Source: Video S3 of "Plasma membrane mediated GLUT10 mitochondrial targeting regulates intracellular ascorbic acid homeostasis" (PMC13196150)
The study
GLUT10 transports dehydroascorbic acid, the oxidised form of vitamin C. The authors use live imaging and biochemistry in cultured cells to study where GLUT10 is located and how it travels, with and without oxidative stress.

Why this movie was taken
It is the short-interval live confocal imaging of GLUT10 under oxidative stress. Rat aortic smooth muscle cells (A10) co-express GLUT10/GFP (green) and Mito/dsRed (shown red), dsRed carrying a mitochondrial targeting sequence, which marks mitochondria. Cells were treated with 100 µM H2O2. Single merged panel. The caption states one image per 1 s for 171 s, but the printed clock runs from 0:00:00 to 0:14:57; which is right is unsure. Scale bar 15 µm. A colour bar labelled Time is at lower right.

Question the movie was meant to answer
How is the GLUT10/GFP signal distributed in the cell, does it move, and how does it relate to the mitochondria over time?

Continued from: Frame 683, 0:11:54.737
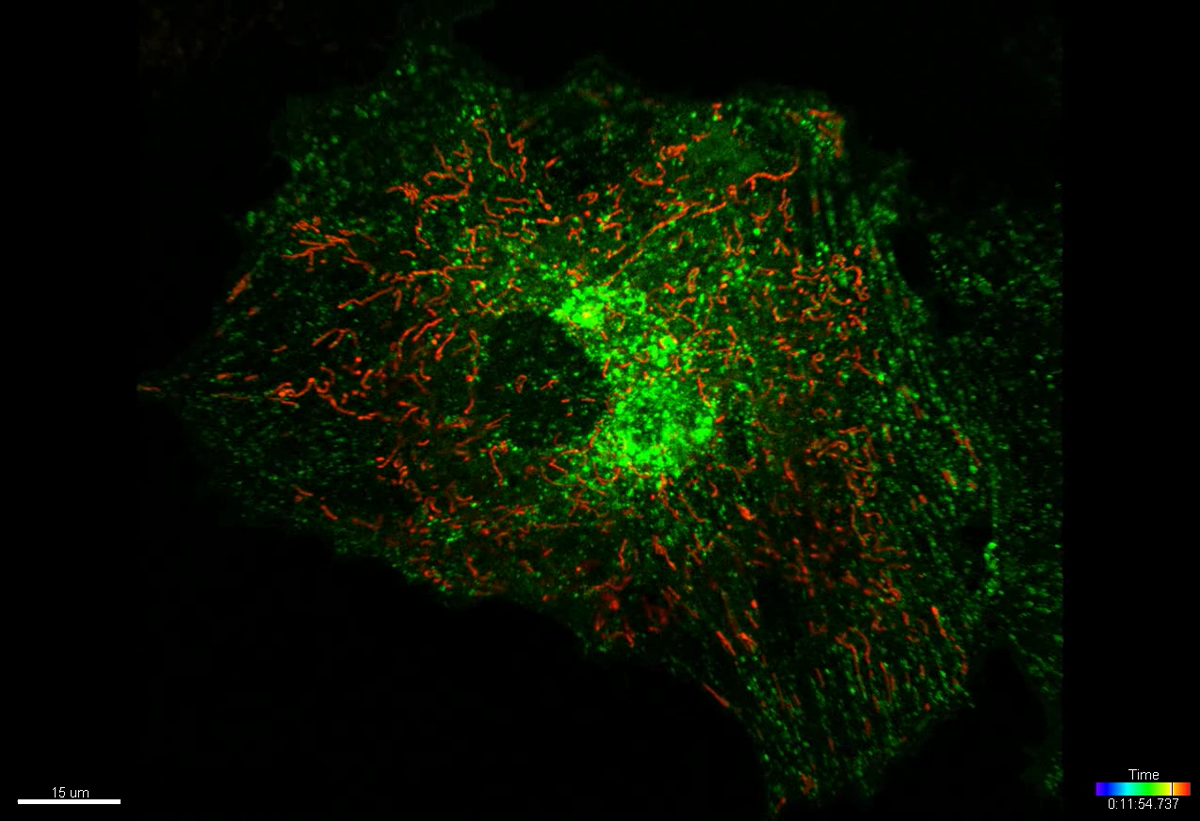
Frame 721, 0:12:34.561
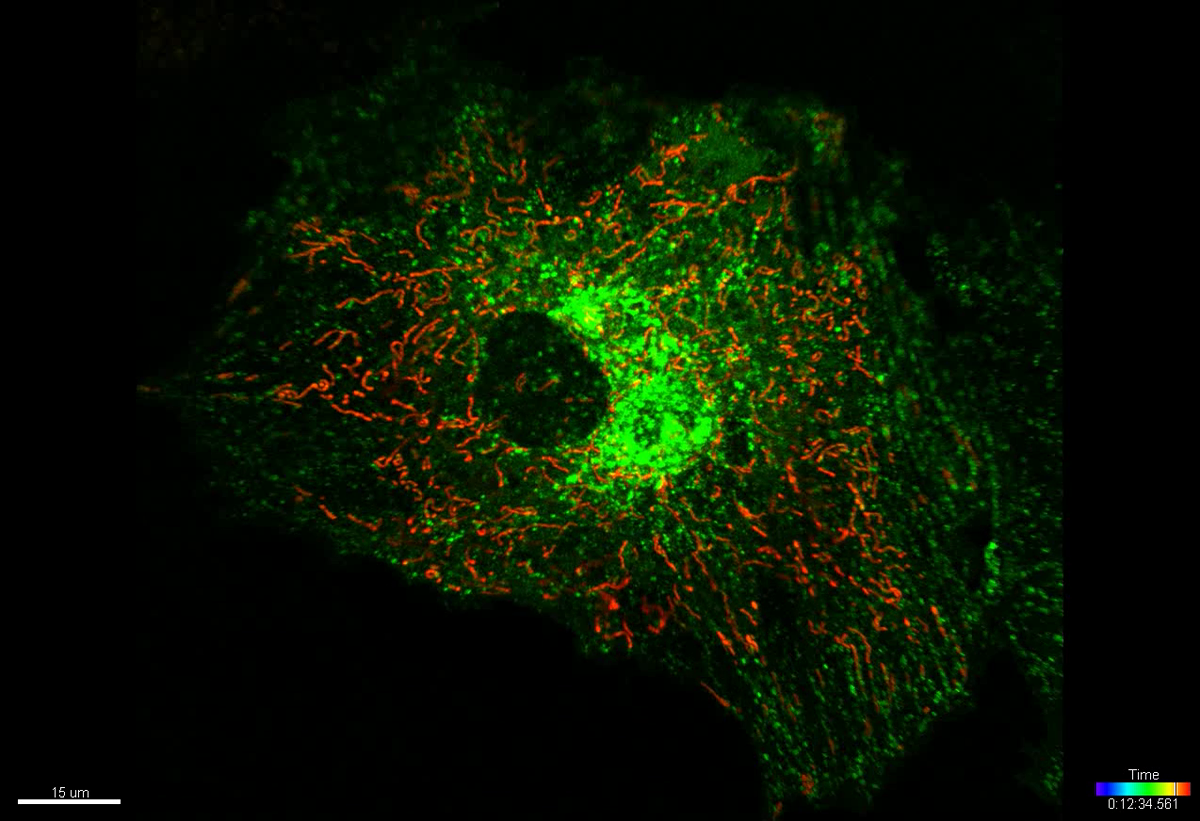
The cell moves another GLUT10 carrier toward a mitochondrion while its main store stays put. Focus rises from the basal layer in two steps with a brief dip near 12 min 14 s. The juxtanuclear cluster brightens, dims and brightens with each step, too quickly and reversibly for GLUT10 import and export, and puncta in the outer margin and the neighbour end blurred.

Between the nucleus and the lower edge, a GLUT10 spot runs about 4.5 µm in 10 s from 12:03, at roughly 0.45 µm/s, and stops about 1 µm short of a mitochondrial tip already flanked by GLUT10. It stays there about 15 s before it is lost. The tip is probably the one an earlier carrier left and returned to. This fits a place where carriers pause or tether, but the gap remains and no transfer is seen.

The cluster's bright core is still its brightest part at this height, beside dark pockets among coarse GLUT10 structures, so its layout has lasted. The lower-edge coil sharpens and the long tubule's inner part fades again, supporting their proposed positions above the basal layer and on a slope through it. Extra overlap around the lobe again follows focus.

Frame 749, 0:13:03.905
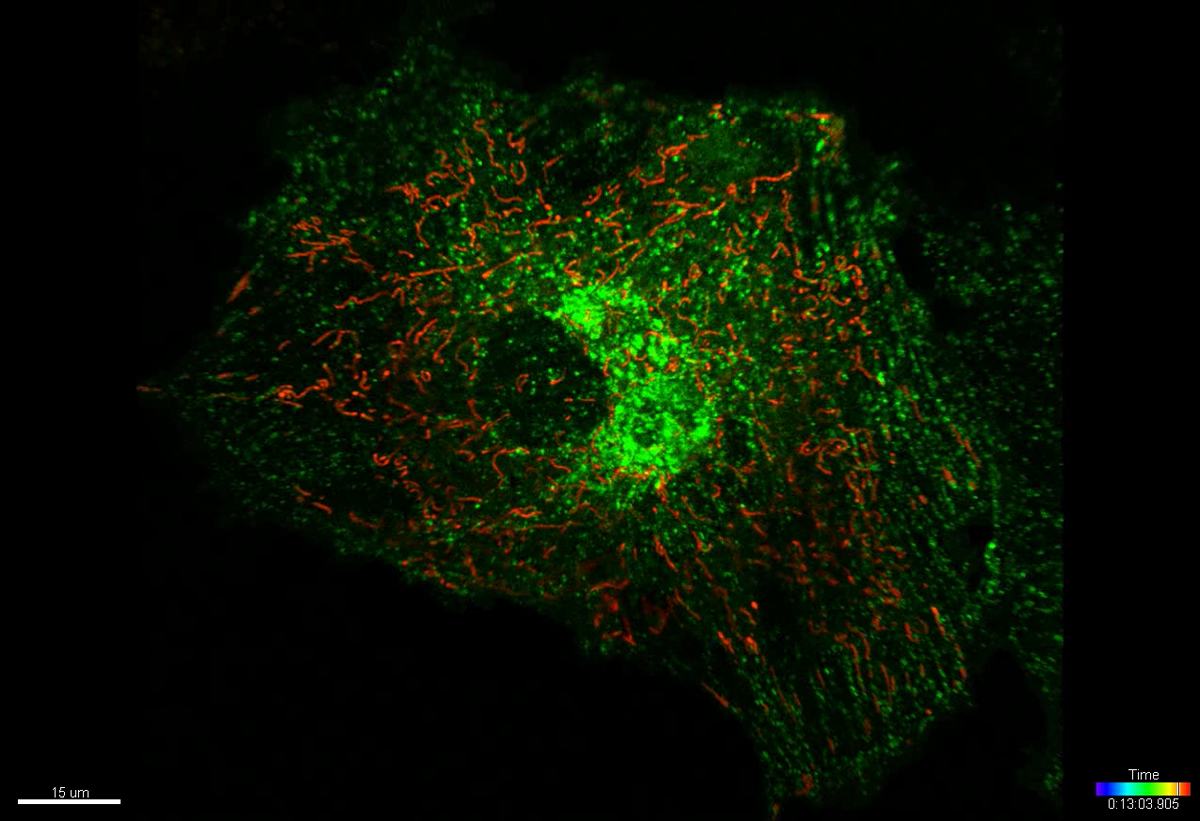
The cell keeps its GLUT10 store beside the nucleus through another 29 s of peroxide, with no visible net export. For about 20 s the cluster stays bright against a sharp nuclear oval. It then dims, mostly in the last 4 s, as puncta sharpen under the nucleus, at the margins and in the neighbour together, so focus has dropped to the basal layer again.

The cluster's bright core stands out clearly while the plane is high and dims with the rest as it falls, and the dark pockets beside it stay recognisable. This is the layout seen from early on, so the membranes need not have been rebuilt. The smooth patch fades while puncta around it sharpen, so this sheet of ER or surface membrane probably lies above the basal layer.

Straight mitochondrial tubules beyond the smaller lobe look more continuous in the lower plane. The ring under the nucleus stays closed, while the rod beside it bends from straight to curved, so single mitochondria still flex without breaking. Overlap around the lobe falls with focus, again favouring stacking, and no GLUT10 carrier can be followed to a mitochondrion.

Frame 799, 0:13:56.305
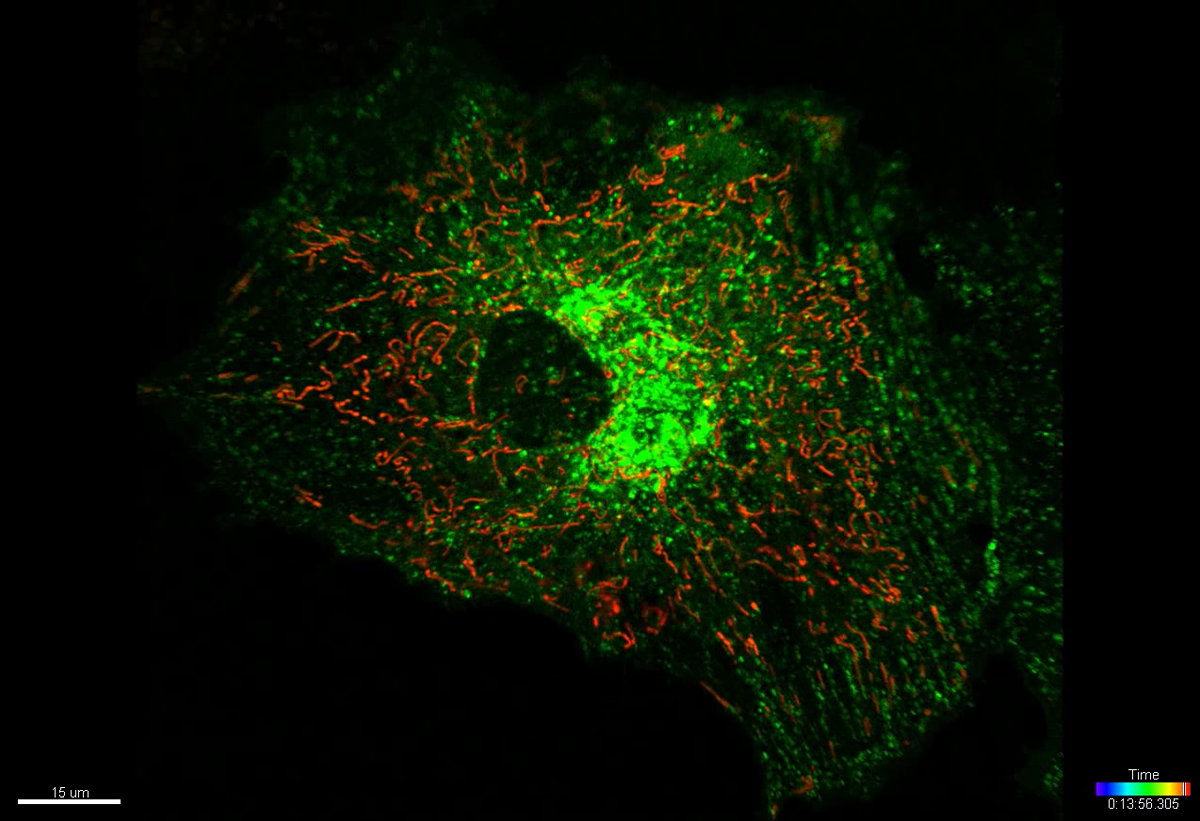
The cell keeps its GLUT10 store beside the nucleus through another 52 s of peroxide, while focus climbs from the basal layer, mostly within the first 25 s, dips slightly near 13 min 48 s and rises again. The cluster brightens and the nucleus becomes a sharp oval as puncta fade together in the outer margins and the neighbour, so GLUT10 import need not be involved. The gap beside the cluster and the smooth patch return, as expected if both lie above the basal layer.

The cluster's core and the dark pockets beside it are recognisable on the way up as well as down. The core is less dominant than before, but the whole cluster is dimmer, so bleaching and slow focus drift explain this at least as well as remodelling.

A curved mitochondrion is clear along the nuclear edge opposite the cluster, where one has been seen for minutes, with arcs beside it, so extended tubules survive this late. The ring under the nucleus dims but remains, and the curved rod beside it persists. Mitochondria still thread through the smaller lobe, yet added overlap there again follows focus, with no traceable GLUT10 delivery.

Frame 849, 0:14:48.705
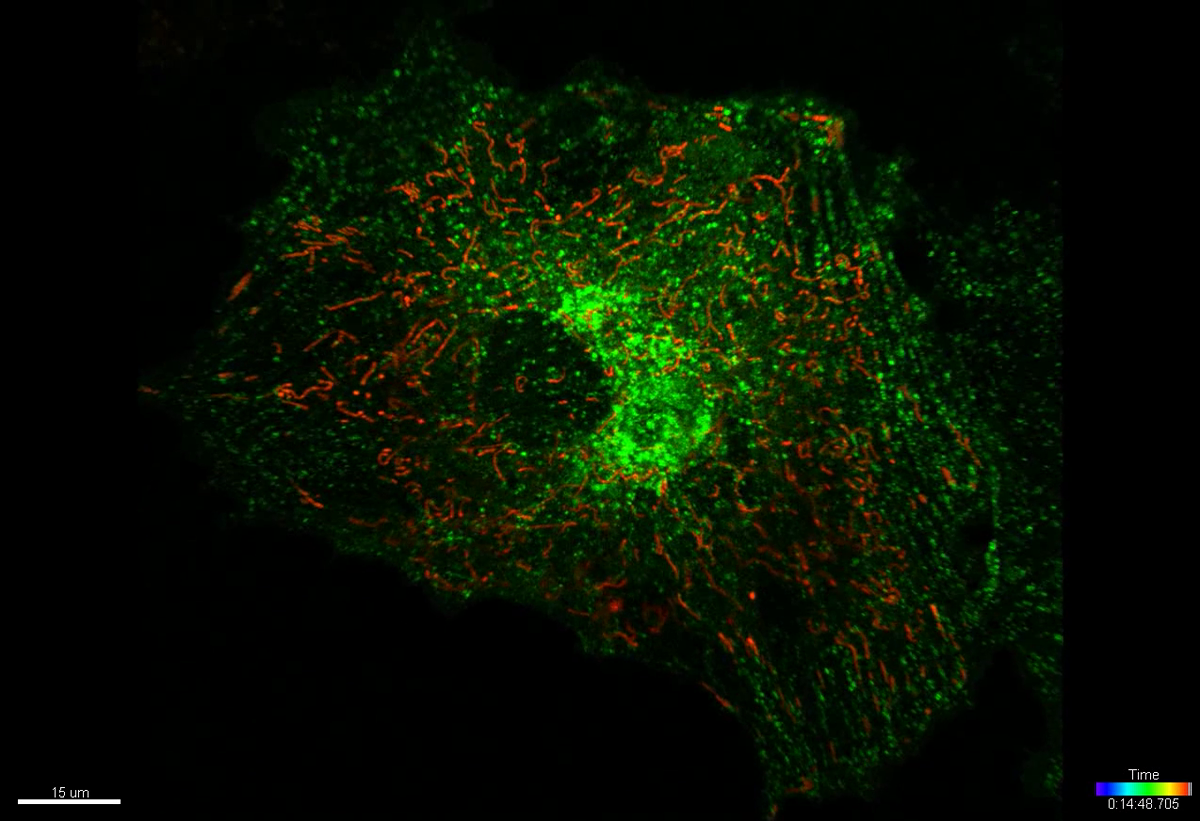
The cell keeps its GLUT10 store beside the nucleus through the last 52 s of peroxide shown here, while some mitochondria change shape. Apart from a slight dip near 14 min 15 s, the juxtanuclear cluster stays bright for about 44 s. It then dims as puncta sharpen under the nucleus, at the margins and in the neighbour, so focus has dropped again and GLUT10 export need not be involved. Its core and adjoining dark pockets stay in place until that drop.

Across the nucleus from the cluster, mitochondrial arcs give way to straighter, nearly parallel rods by about 14 min 24 s, before the main focus drop. Pulling or sliding along microtubules probably straightens them, though tilt could contribute. The curved mitochondrion at the nuclear edge fades with the late drop, whereas the ring beneath the nucleus and the curved rod beside it persist.

Over nearly 15 min by the clock, GLUT10 remains in the cluster and in puncta mostly between mitochondria. A few carriers have made runs of several micrometres, but overlap stays scattered, with no sustained recruitment.

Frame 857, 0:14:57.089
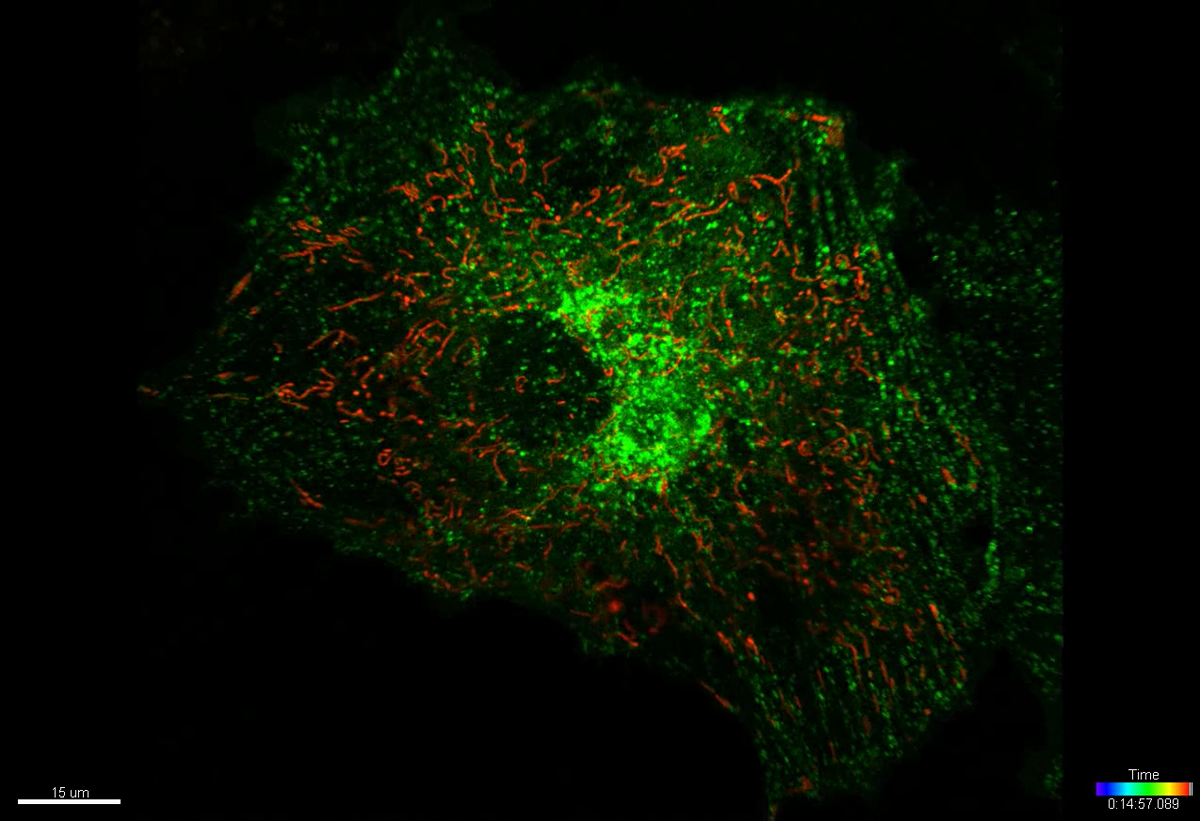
The cell ends the movie with GLUT10 still stored mainly beside the nucleus, and these last 8 s bring no convincing redistribution. The juxtanuclear cluster and the smooth patch remain, the cluster's core now faint in this low plane. Puncta in the neighbour soften slightly while the gap beside the cluster darkens, so focus has probably risen a little.

Mitochondria hold their shapes: the ring under the nucleus and the curved rod beside it, the branched tubule near the smooth patch and the rods across the nucleus from the cluster all persist. Over the whole movie the measured segments shorten only from about 3.1 to 2.7 µm, in step with falling signal, so widespread fragmentation is not evident.

GLUT10 puncta away from the cluster come within 0.5 µm of a mitochondrion about as often as chance predicts, near 37% throughout. Most move little, with a median net shift of about 0.2 µm in 10 s, while a few are transported for micrometres. The movie argues against mass transfer, but not against rare deliveries or recruitment before imaging began. Without an untreated cell here, the arrangement cannot be attributed to peroxide.

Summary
This smooth muscle cell keeps GLUT10, the dehydroascorbic acid carrier, in two pools: a juxtanuclear cluster, which could be ER, Golgi or recycling endosomes, and hundreds of small puncta, probably vesicles or endosomes, reaching the cell edge. Mitochondria run between them as separate rods and curved tubules. Both pools are present at 0:00 and 14:57. The clock advances 1.05 s per image, agreeing with the stated 1 s interval; 171 s may be the playback length.

The cluster repeatedly seems to empty outward, as near 8:00 and 11:54, but marginal puncta sharpen simultaneously and the change reverses, so a falling focus explains it better than export. Its slow overall dimming fits bleaching and drift.

Most puncta barely move, but a few carriers run several micrometres at about 0.2–0.6 µm/s. Mitochondria bend and some straighten by about 14:24, with no general fragmentation; a small ring under the nucleus stays closed throughout.

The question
Distribution is clear: GLUT10 is concentrated beside the nucleus and scattered as puncta, seen at 0:00, 2:18 and 14:57. It does move. Straight runs outnumber those expected by chance about sevenfold, and roughly four in five of those with a clear radial direction lead away from the cluster. One carrier leaves a mitochondrial tip at 9:02, travels about 7 µm and returns by 9:51; another runs 4.5 µm from 12:03 and stops about 1 µm from a tip.

Puncta away from the cluster lie within 0.5 µm of mitochondria no more often than chance, early or late, so no mass recruitment occurs here. Contact and transfer are not resolved. Without pre-peroxide or untreated images, peroxide's effect cannot be judged.

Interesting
1. Carriers pause at or near mitochondrial tips between the nucleus and the lower edge (9:02–9:51, 12:03–12:30). Contact sites or shared microtubules could hold them there. The movements are secure, docking is a guess. Faster imaging with microtubule and endosome markers, with and without peroxide, would test it.

2. GLUT10 puncta and mitochondrial rods align in the stretched margin, and dark stripes separate puncta near the opposite margin (11:54, 14:57). Stress fibres may exclude vesicles and, with microtubules, channel both organelles. The alignment is certain, its cause a guess. Actin and tubulin labels, then selective depolymerisation, would test it.

3. The cluster keeps a bright core beside dark pockets (0:29 to 12:47, fainter later), and a smooth GLUT10 patch persists elsewhere. Other work found no GLUT10 in the Golgi of A10 cells and ER in fibroblasts [PMC5578206], so folded ER is possible. A companion cell expressing GLUT1/GFP also has a juxtanuclear cluster, so it need not be specific to GLUT10. ER and Golgi markers, with endogenously tagged GLUT10 to exclude overexpression, would distinguish these.

